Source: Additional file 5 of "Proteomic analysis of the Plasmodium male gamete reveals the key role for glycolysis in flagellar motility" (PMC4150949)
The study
The authors purify male gametes (microgametes) of the rodent malaria parasite Plasmodium berghei, list their proteins by mass spectrometry, and test how these cells, which swim with a single flagellum (axoneme), obtain energy for motility. In the motility assay, infected mouse tail blood is put in exflagellation medium for 10 min so that male gametes form and are released, then diluted in PBS with or without test compounds, and single gametes are filmed for 5 s.

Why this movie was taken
It is the example recording that goes with the description of male gamete beating used to score motility. It is a single panel of transmitted light in grey, with no fluorescent marker. The methods say phase contrast; the frames look more like differential interference contrast. Strain and any treatment are not stated for this movie; it is probably an untreated gamete. The methods give 13 images per second; the printed clock runs from 0 to 4.98 s over 64 frames (about 0.08 s apart). Scale bar 5 µm.

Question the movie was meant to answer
How does the flagellum of one male gamete beat over about 5 s, and how does the cell move?

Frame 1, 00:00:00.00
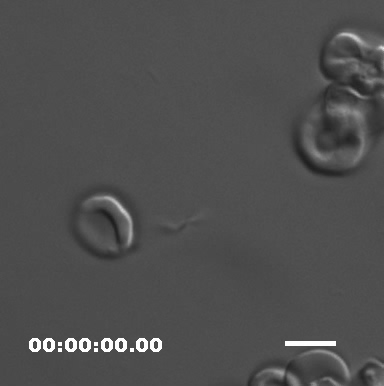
The thin, kinked thread beside the lone red blood cell is a free *Plasmodium berghei* male gamete, a cell that is little more than a swimming flagellum. From other work, it consists of a 9+2 axoneme and a slender condensed nucleus within one plasma membrane, with no recognised mitochondrion. An activated male gametocyte replicates its genome three times, assembles axonemes in its cytoplasm, and releases up to eight gametes by exflagellation. In the mosquito midgut, each must find and fertilise a female among blood cells. Dynein arms hydrolyse ATP to slide the microtubule doublets, and restraint on that sliding turns it into travelling bends. Motility therefore depends on ATP supplied along the whole cell, probably by glycolysis, and beating in single gametes is the readout for testing that supply.

Here the gamete has already separated from its parent. Its axoneme holds at least one bend near mid-length, as expected of a flagellum caught mid-beat, though one frame cannot prove movement. Only about 5–6 µm is sharp, roughly half the usual length, and both ends fade, so the rest probably lies outside the focal plane and the bend may be three-dimensional. The end nearer the red cell could already reach that cell's edge, where a faint extra mark shows, so contact cannot be ruled out. Neither the leading end nor the swimming direction can be assigned yet.

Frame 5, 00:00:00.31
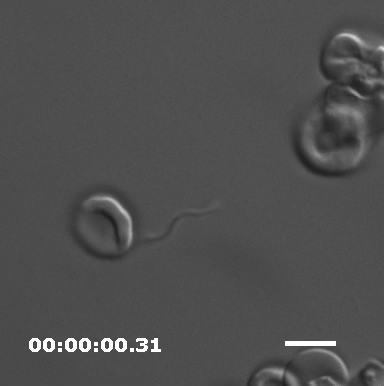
The axoneme is active, bending slowly over this third of a second. The near-mid-length kink opens into two smooth, opposite bends, and both shift by roughly 1 µm toward the end beside the red cell. This fits dynein-driven sliding that switches sides along the flagellum and passes bends slowly along it. However, the shape changes by small steps without completing a beat, so part of the shift could be the cell tilting or unbending. At 13 images per second, a beat close to 13 Hz would also look falsely slow.

About 9–10 µm of the gamete is now sharp, which supports the earlier guess that much of it lay out of focus and suggests that it has rolled or levelled into the focal plane. The midpoint barely moves while both visible ends lengthen outward, so there is little net swimming. The near end now reaches almost to the red cell's edge, but the red cell does not move, so attachment cannot be judged.

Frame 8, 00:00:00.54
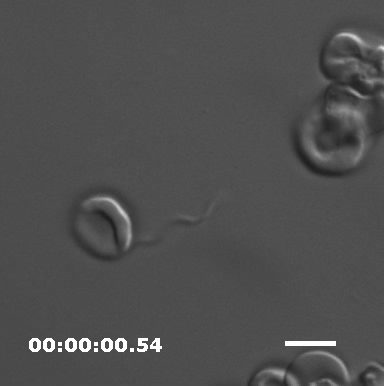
The axoneme now forms a new bend at the end farther from the red cell, which argues for active beating rather than tilting alone. An almost straight stretch curves by 0.39 s, sharpens into a hook by 0.54 s, and moves about 1 µm toward the red cell, while the older bends shift less. Dynein sliding probably starts at the far end and switches sides as it travels, at an apparent 6–7 µm/s. If the bends run from base to tip, that far end is the basal end, and the wave should drive the gamete away from the red cell. Aliasing at this frame rate still leaves the true direction and speed provisional.

A middle stretch fades by 0.54 s while its neighbours stay visible, so the wave probably leaves the focal plane, although orientation-dependent contrast could contribute. The gamete has barely advanced. Its near end meets the red cell's edge, but that cell stays still, so contact, overlap and attachment remain indistinguishable.

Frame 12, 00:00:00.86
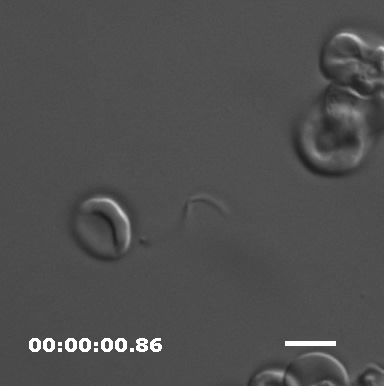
The axoneme generates the next, opposite bend at the far end, so bending now alternates in side, as expected if the active set of dyneins switches. The far end swings over from pointing away to curving back in an arch, while a sharp corner travels about 2 µm toward the red cell between 0.62 and 0.86 s, or roughly 8 µm/s. Steady small steps in one direction strengthen the case for bend initiation at the far end and for a truly slow beat. Aliasing is less likely but not excluded. One reversal in about 0.3 s suggests an apparent beat of 1–2 Hz.

The near end shrinks from a short line to a dot, probably because it tilts along the viewing axis, while the middle remains faint. This fits the non-planar beating reported by holography of *Plasmodium* gametes. A gap of about 1 µm opens beside the unmoved red cell, which argues against firm attachment. Tilt could explain much of that gap, so net swimming is still unproven.

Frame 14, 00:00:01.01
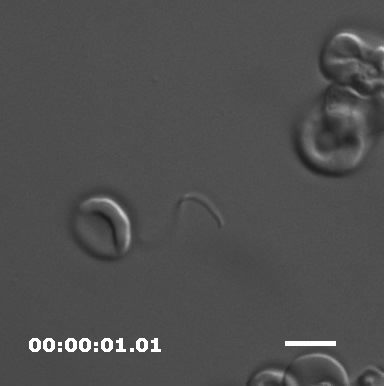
The axoneme carries the far-end bend on toward the red cell while the part behind it keeps swinging to the same side. The corner advances about 0.3 µm in each of two even steps, or roughly 4 µm/s, slower than before. The far end swings about 1.5 µm further round. Dyneins on one side are probably still driving sliding there, because the last few micrometres, though now straighter, have not reversed. Steady progress is what a slow beat would give, although a beat held close to the frame rate would look the same.

The far end becomes sharp as the near-end dot fades into a faint, shallow curve, so the cell is probably rolling or tilting as it beats. That curve joins the middle stretch and reveals a bend opposite to the arch, giving a traceable length of about 12 µm, near that expected for a whole gamete. The near end stays about 1 µm from the red cell while the far end moves inward, so this interval shows bending without clear forward swimming.

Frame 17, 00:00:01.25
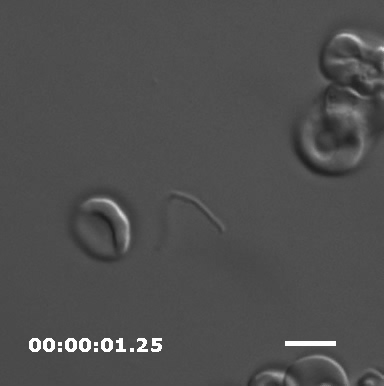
The axoneme carries its opposing bend toward the end beside the red cell and apparently off it, completing the bend's passage along the flagellum. The faint near-end curve flattens and disappears by 1.25 s, leaving one shallow limb that ends about 2.5–3 µm from the red cell instead of 1 µm. About 11–12 µm remains traceable, so most of this retreat is probably the tip swinging, although tilt could hide a short terminal stretch.

The following corner travels another 1 µm in the same direction, at 4–5 µm/s, while the arch behind it straightens from a strong curve. Dynein sliding on that side is probably relaxing at the far end as the opposing set takes over, but no opposite bend is clear there yet.

The free swing of the near end beside a still red cell weakens attachment further. The far end moves outward only about 0.5 µm, little enough to come from unbending, so net swimming remains unproven.

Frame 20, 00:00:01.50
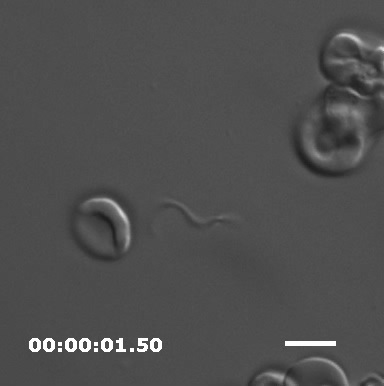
The axoneme now reverses bending at the far end, starting the opposite bend that was missing at 1.25 s. The last few micrometres stay nearly straight until 1.34 s, then curve the other way by 1.42 s and more deeply by 1.50 s. Dynein sliding has probably switched sides there, a change faster than the slow bend travel before it. The last bend to this side formed near 0.5 s, so a full cycle takes about 0.9 s, at the low end of the earlier 1–2 Hz estimate; one repeat cannot establish the rhythm.

The older corner softens into a rounded crest and moves only about 0.6 µm toward the red cell, so bend travel is uneven. The new bend deepens almost in place.

Both ends fade by 1.50 s, consistent with non-planar bending. Compared with the matching shape at 0.54 s, one cycle ago, both ends now lie about 2 µm farther from the nearly still red cell. Shape change alone should cancel over a full cycle, so the gamete is probably swimming slowly, at about 2 µm/s, far end first. That is opposite to its bend travel, as expected for a smooth flagellum, and makes the slow wave more likely to be real than a sampling effect.

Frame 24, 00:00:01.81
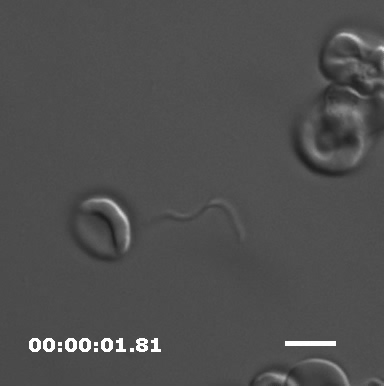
The axoneme sends on the bend that was forming at 1.50 s and starts its opposite behind it, so the far end has reversed again. The earlier bend travels about 1.7 µm toward the red cell in 0.31 s, or 5–6 µm/s. It deepens until about 1.65–1.73 s, then flattens by 1.81 s, through weaker curvature or tilt. Behind it, the new arch is clear by 1.57 s and deepens almost in place as the far tip swings about 2 µm sideways, probably because the opposing dyneins now drive sliding there.

The previous arch on this side began near 0.62 s, so a second interval of about 0.9 s supports a rhythm near 1 Hz. Same-side bends about 5 µm apart at that rate predict the measured speed. Reversals are unevenly spaced, however.

Within this interval the near end straightens to roughly 1.3 µm from the red cell and the far end barely moves outward, so most of the change is unfolding. Against one cycle ago the cell's midpoint still lies about 1 µm farther from the red cell, so the slow advance seen by 1.50 s has been kept. About 12–13 µm is traceable.

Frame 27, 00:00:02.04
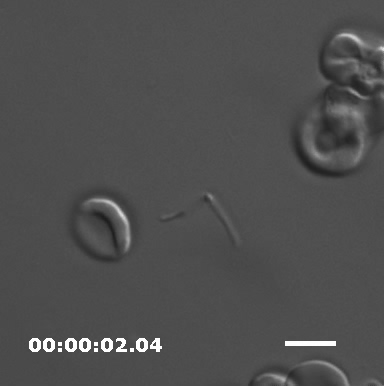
The axoneme carries the arch that began near 1.57 s on toward the red cell, about 1 µm in three even steps (4–5 µm/s), while the far limb behind it straightens. This resembles 1.25 s, roughly 0.8 s earlier, so the beat still fits a rhythm near 1 Hz. Dynein-driven bending on that side is probably ending at the far end, but the opposite bend has not yet appeared there.

The arch sharpens into a corner with a compact dot, while the adjoining stretch fades. The flagellum probably turns partly along the viewing axis there, adding evidence for non-planar bending. The opposing bend nearer the red cell flattens without clear travel; it may be relaxing or rotating out of view.

The near end retreats from about 1.5 to 3 µm from the red cell and the far end shifts slightly inward, so this short step is mostly folding and tilting. Against the matching stage at 1.09 s, however, the near end is about 2 µm and the far end about 1 µm farther from the red cell. The gamete is therefore still creeping away from it at a little under 2 µm/s, opposite to its bend travel.

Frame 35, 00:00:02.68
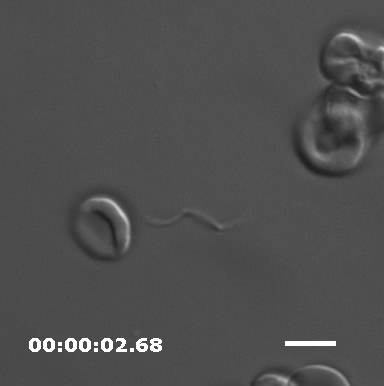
The gamete abruptly leaves its slow beat, and its direction of travel reverses with it. Until 2.45 s the familiar sequence repeats: the far limb reverses by 2.12 s and its new bend deepens by 2.29 s. The older crest almost stalls, moving less than 1 µm in 0.4 s, while the cell completes a second slow cycle. At 2.37 s both ends lie about 3.5 µm farther from the red cell than in the matching shape at 0.54 s, so two cycles carried the gamete away at about 1.8 µm/s, far end first.

By 2.60 s the axoneme shows a smooth S with nearly opposite curvature, and it has changed almost as much again by 2.68 s. If dynein-driven bends are being followed, they now move roughly 35–50 µm/s, near 6 Hz, and their direction cannot be read from the shapes. The slow phase was probably not a fast beat sampled near the frame rate, because that should have driven the cell much faster than it moved.

The near end fades to a dot about 4 µm from the red cell by 2.45 s, then reappears within 2 µm by 2.68 s. Tilt exaggerates that jump, but the middle of the visible flagellum also shifts more than 1 µm back toward the red cell, the first sign that the near end now leads.

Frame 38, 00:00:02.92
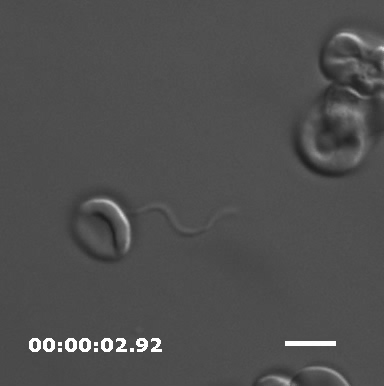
The axoneme now changes shape by a large part of a beat between frames, so the quick bending seen at 2.60 s was not an isolated slip. Followed from the end near the red cell rearward, bends move about 3.5–4 µm per frame, near 45 µm/s, in fairly even steps. Followed the other way, they take steps of uneven size. The straight far limb has become a deep new bend by 2.92 s, which suggests dynein sliding switches sides along the flagellum within 0.08 s.

The shapes at 2.76 and 2.92 s nearly match, shifted about 1.5 µm toward the red cell. If bends run away from the red cell, slightly less than one cycle passes in 0.16 s, or 5–6 Hz; if they run toward it, slightly more, about 7 Hz. The frame rate allows other frequencies too. The beat has probably quickened several-fold from the slow rhythm near 1 Hz.

The near end again meets the still red cell's edge and the far end moves inward about 0.5–1 µm. The midpoint has moved about 1 µm in this interval, continuing the movement toward the red cell that began by 2.68 s. Bending and tilt contribute, but the gamete is probably starting to swim this way.

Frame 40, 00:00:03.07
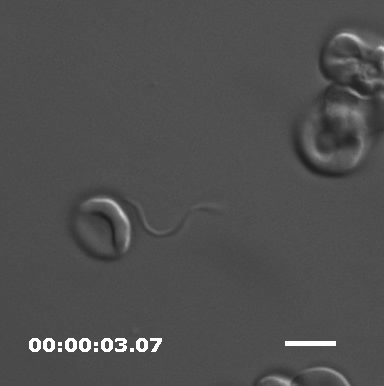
The gamete keeps beating through a large part of a cycle between frames, and its whole cell now moves toward the red cell. By 3.00 s the bends are nearly opposite to those at 2.92 s. By 3.07 s similar bends are deeper and sit about 0.7 µm farther from the red cell. Taken as bends moving away from it, this gives about 4–5 Hz; taken as nearly a full cycle toward it, about 9 Hz. Either way the two steps are uneven, so dynein-driven bending is not a steady rhythm here, or one frame interval misrepresents it.

Both ends shift toward the red cell, the near one by about 1 µm and the far one by about 2 µm, while traceable length stays near 12 µm. The midpoint moves about 1.5 µm, so this is swimming with the near end leading, the reverse of the earlier slow advance. Smooth flagella usually swim opposite to their bends, so the wave has probably reversed too and now starts at the near end. Which end is basal cannot be told, because one of the two waves must run from tip to base. The near tip now lies beside the red cell's shoulder, without visibly moving it.

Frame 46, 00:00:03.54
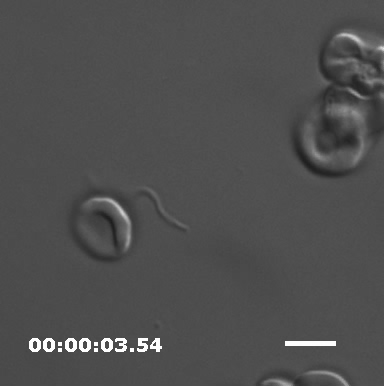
The gamete is now swimming: its dynein-driven beating carries the whole cell toward and along the red cell's edge. The far end trails in by about 3–4 µm toward the red cell and drifts about 2 µm sideways within 0.47 s, roughly 8 µm/s, well beyond the earlier swing and tilt. The near end therefore leads. Only about 7 µm stays sharp, while a faint trace appears just beyond the red cell by 3.54 s. It is probably the leading part, passing the unmoved cell out of focus, with no sign of attachment.

The axoneme's bends almost reverse between several successive frames, as at 3.31 and 3.39 s, consistent with about 6 Hz, though direction and multiples stay unresolved. Because a smooth flagellum is usually pushed opposite to its wave, the bends probably start at the leading end. The slow advance had the other end in front, so the gamete has reversed its swimming, and probably its wave, while going about four times faster. Release from surface drag alone would not reverse the direction of travel, so a change in the beat itself is more likely.

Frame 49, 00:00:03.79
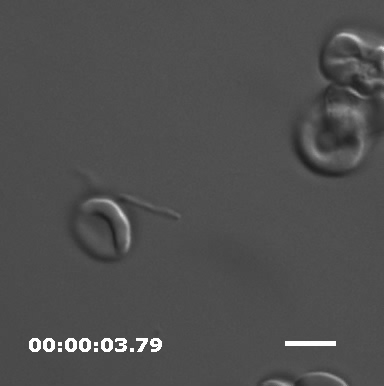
The gamete keeps swimming past the red cell, and its dynein-driven beat now swings the trailing end from side to side almost every frame. That tip reverses by about 1.5–2 µm at each step, so alternate frames resemble each other, as expected for a beat near 6 Hz; multiples remain possible. Compared at matching positions, the tip advances about 1 µm in 0.15–0.17 s, or roughly 6 µm/s, and the leading end moves about 1 µm in the same direction. Both ends shifting together make this true translocation.

At 3.71 s the faint leading part joins the trailing part along the red cell's edge, supporting the earlier guess that they are one gamete, spanning about 11 µm. The rear 6 µm looks almost straight at 3.79 s, while the front stays blurred, probably because the beating cell is tilted or its bends lie partly along the viewing axis. The red cell remains still as the gamete slides by, so a firm grip is unlikely, though light contact or drag is possible.

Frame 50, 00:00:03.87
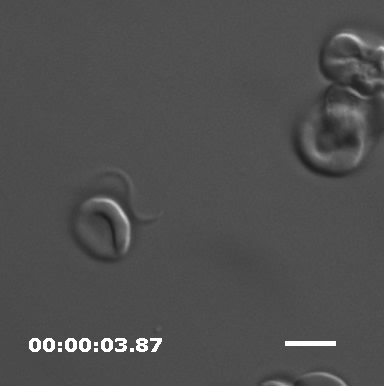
The gamete's axoneme bends from almost straight into a deep S within 0.08 s, so dyneins are probably driving sliding on opposite sides in its front and rear halves. The leading half arches away from the red cell, clearing its upper rim by up to about 2.5 µm, while the trailing half curls the other way beside its shoulder. The red cell stays still, which further weakens attachment, at least along the front.

About 11–12 µm can now be traced, yet the ends are only 7–8 µm apart instead of 11 µm. Both draw inward by nearly 2 µm while their midpoint hardly moves, so this step is folding, without measurable swimming. Because the earlier span nearly equalled today's full length, I doubt my suggestion that deep bends were hidden along the viewing axis at 3.79 s; the flagellum was probably truly straighter. Bend depth therefore seems to vary during the beat, although rolling may add to the change, and one step cannot show wave direction.

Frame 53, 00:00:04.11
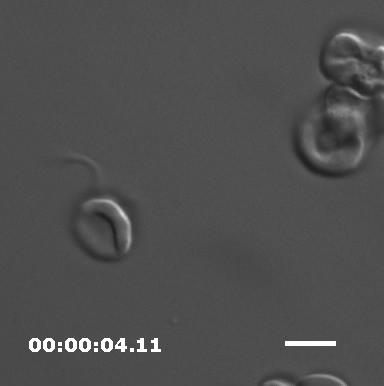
The gamete swims on past the red cell, each beat now pushing its leading end into open fluid. Between 3.87 and 4.03 s, which show similar arches over the red cell, the trailing tip advances about 2.3 µm and the leading tip at least as far, roughly 14 µm/s and faster than the earlier 6–8 µm/s, though unfolding adds to it. A small free particle drifts the opposite way, so flow is unlikely to be carrying the cell; dynein-driven thrust probably is.

The arch stays almost still beside the red cell while the gamete moves forward, so it shifts several micrometres backward along the flagellum. With shapes nearly opposite at 3.95 s, this fits a beat near 6 Hz with bends starting at the leading end, though aliasing remains possible.

By 4.11 s only the front 6–7 µm is traceable, newly hooked. The rear is probably lost against the red cell or out of focus. The red cell barely moves, so the gamete slips past without a firm grip.

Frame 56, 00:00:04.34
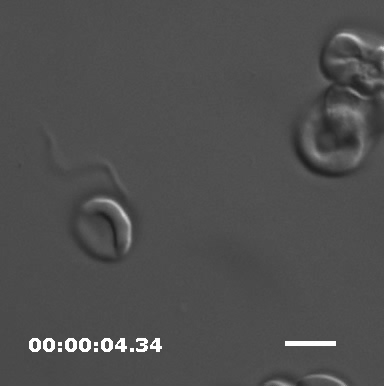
The gamete keeps swimming and moves its whole length past the red cell, its axoneme still throwing deep alternating bends. The rear, lost at 4.11 s, reappears at 4.18 s to complete an S of 12–13 µm, supporting the guess that it was only hidden. By 4.34 s even the trailing tip lies just outside the still red cell's edge, so nothing tethers it.

The shapes at 4.18 and 4.34 s resemble each other, with a different form between them, and both ends advance about 1 µm over that pair, or roughly 7 µm/s. The main bend sits about 1.5 µm nearer the leading tip at 4.34 s. If dynein-driven bends start at the leading end and run backward, slightly less than one cycle has passed, giving about 5 Hz, close to the earlier 6 Hz; aliasing still allows others.

The free particle drifts against the forward motion but shares its sideways component, so thrust probably explains the advance while drift may add to the movement away from the red cell.

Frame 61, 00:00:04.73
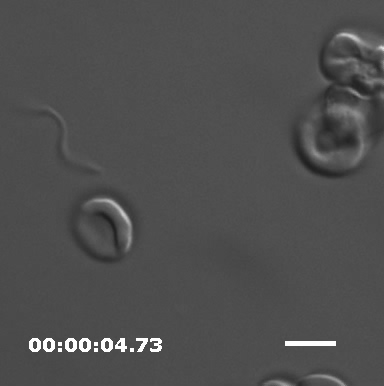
The gamete swims clear of the red cell, its axoneme alternating between nearly opposite bends. The shapes at 4.34, 4.50 and 4.65 s resemble one another, as do those at 4.58 and 4.73 s, so dyneins probably complete about one cycle per two frames, near 6 Hz; multiples remain possible. At 4.42 s the cell is straighter, so bend depth still varies.

Both ends advance about 3 µm in 0.39 s, roughly 8 µm/s, while about 12 µm stays traceable, so this is true translocation. The trailing tip now lies more than 2 µm from the still red cell.

Across similar shapes, the main crest slips slightly toward the trailing tip, then back toward the leading tip. This does not support the 5 Hz I inferred from one such slip, and wave direction still rests on the swimming direction. A nearby particle briefly shifts roughly with the gamete, so flow could contribute, but the regular beating makes dynein-driven thrust the likelier main cause.

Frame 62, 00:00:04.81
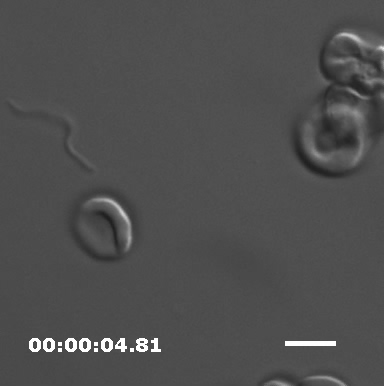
The gamete swims on freely while its axoneme sets up a new bend at the leading end, the place where I proposed bends begin. That front, a simple arch at 4.73 s, now curves the opposite way just behind the tip, so dynein sliding there has probably switched sides within 0.08 s. If the main crest is the same bend, it has moved from about 3.5 to 6 µm behind the leading tip. That would be rearward travel near 30 µm/s, about a third of a cycle and roughly 4–5 Hz. This is better support for a wave running from the leading end backward, the direction that should push the cell forward, but a forward-running wave of higher frequency would look the same.

Both ends advance about 1 µm and roughly 12 µm stays traceable, so translocation continues. The apparent speed, about 12 µm/s, includes the change of shape. The trailing tip clears the still red cell a little further.

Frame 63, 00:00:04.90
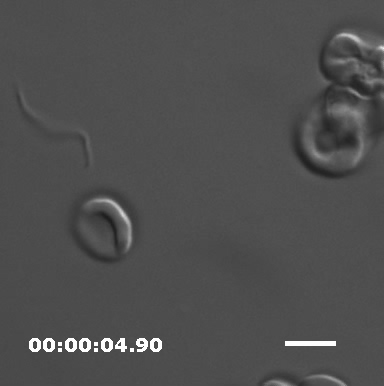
The gamete passes bends backward along its axoneme, strengthening the case for a wave that starts at the leading end. The bend newly formed just behind the leading tip at 4.81 s now lies broadly about 4.5–5 µm back. The main crest has sharpened into a corner and moved from about 6–6.5 to 9 µm. Two opposite bends shifting together by 2.5–3 µm, at about the previous step's speed, fit dynein activity switching sides as it spreads rearward at 30–35 µm/s. The third bend, near the trailing end, has apparently run off the tip.

With bends about 4.5 µm apart, this is roughly 3–4 Hz, so the near two-frame repeat I read as 6 Hz no longer holds here; a forward wave near 8 Hz remains possible. The leading tip swings about 2 µm sideways, but both ends advance only 0.5–0.7 µm, about 6–8 µm/s, so swimming continues at the earlier pace and 12 µm/s was probably inflated by bending.

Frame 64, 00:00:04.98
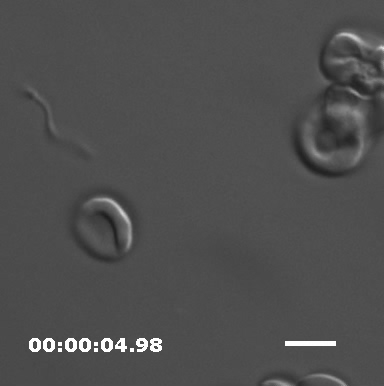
The gamete starts another bend at its leading end while sending the previous one rearward, the third step in a row that fits a wave running from front to rear. The broad bend of 4.90 s tightens and shifts about 2.3 µm toward the trailing end, near 30 µm/s, and an opposite bend appears about 2.5 µm behind the visible front. Dynein sliding has probably switched sides there again, at roughly 3–4 Hz. A forward wave near 10 Hz could still look the same.

Both ends blur and draw inward by about 1 µm, and traceable length falls from nearly 13 to 10 µm. The cell is probably tilting or rolling out of focus, as its non-planar beat would allow. Its midpoint barely moves, so this step shows no measurable advance.

Over 5 s, the gamete progressed from a slow beat near 1 Hz, which carried it away from the red cell at about 2 µm/s, to fast swimming the opposite way at roughly 7–8 µm/s. Advance per beat is similar in the two phases, roughly 1.5–2 µm, which supports a true change of pace and of wave direction, although this frame rate cannot fix the fast frequency.

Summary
The *Plasmodium berghei* male gamete is essentially a swimming axoneme with a nucleus. From other work, dyneins spend ATP to slide microtubule doublets, and restraint on that sliding turns it into travelling bends. This gamete used two beats in 5 s. Until 2.53 s it beat slowly, near 1 Hz. Bends started at the end away from the red cell and moved toward that cell at 4–8 µm/s, while the gamete crept the opposite way at about 2 µm/s. Both ends lay about 3.5 µm farther out at 2.37 s than in the matching shape at 0.54 s. From 2.60 s the shape changed by a large part of a beat between frames, and the gamete swam back with its other end leading. It met the red cell by 2.92 s, slid along it by 3.54 s and cleared it by 4.34 s, leaving it in place. Between 2.92 and 4.98 s its midpoint moved about 16 µm, or 7–8 µm/s. At 4.81–4.98 s, bends appeared to run from the leading end backward at about 30 µm/s. In both phases the cell probably moved opposite to its wave, pushed by the fluid.

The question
The movie answers much of the question. The flagellum bends alternately from side to side, and the whole cell swims, first slowly one way and then about four times faster the other way. The slow advance shows when the same beat stage is compared at 0.54, 1.50 and 2.37 s; comparing only 0.00, 1.25 and 2.92 s misses most of it because the cell had come back. Neighbouring cells and particles do not drift enough, or in the right directions, to explain either movement.

The slow rhythm is probably real. A beat near 13 Hz could mimic it at this frame rate, but should have driven the cell far faster than 2 µm/s. Fast beating looks like roughly 3–6 Hz with bends starting at the leading end; that frequency and direction rest partly on the swimming direction, because higher frequencies or the opposite wave could look identical. One gamete of unstated treatment cannot show how typical this is.

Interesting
1. The gamete switches from a slow to a fast beat within about 0.1 s near 2.55 s. It advances roughly 1.5–2 µm per beat in both, so speed seems to follow beat rate. Regulated dynein activity is a likelier cause than gradual ATP recovery, because the change is so abrupt. My confidence in the switch is moderate to high, and in its cause low. Filming above 200 images per second, with ATP reporters and glycolysis inhibitors, would test it.

2. Swimming direction reverses at the same moment, so the wave probably reverses too, with one phase running from base to tip and the other from tip to base. *Leishmania* flagella can switch between such beats [PMC7595685], and added cAMP reverses the wave in its demembranated flagella [PMC5110981]; whether *Plasmodium* does so by a similar route is a guess. My confidence is high for the reversal of travel and moderate for that of the wave. High-speed imaging with a fluorescent basal-body marker would show which end starts each bend. The reversal might help a gamete search among blood cells, but here it turned toward the red cell, not away from it.

3. Stretches of the cell repeatedly faded, as at 1.25 and 4.98 s, suggesting a non-planar beat or rolling. This could help the cell slip around blood cells. My confidence in departure from the focal plane is moderate, but low for that function. Three-dimensional holography of gametes among sparse and crowded red cells would test both.

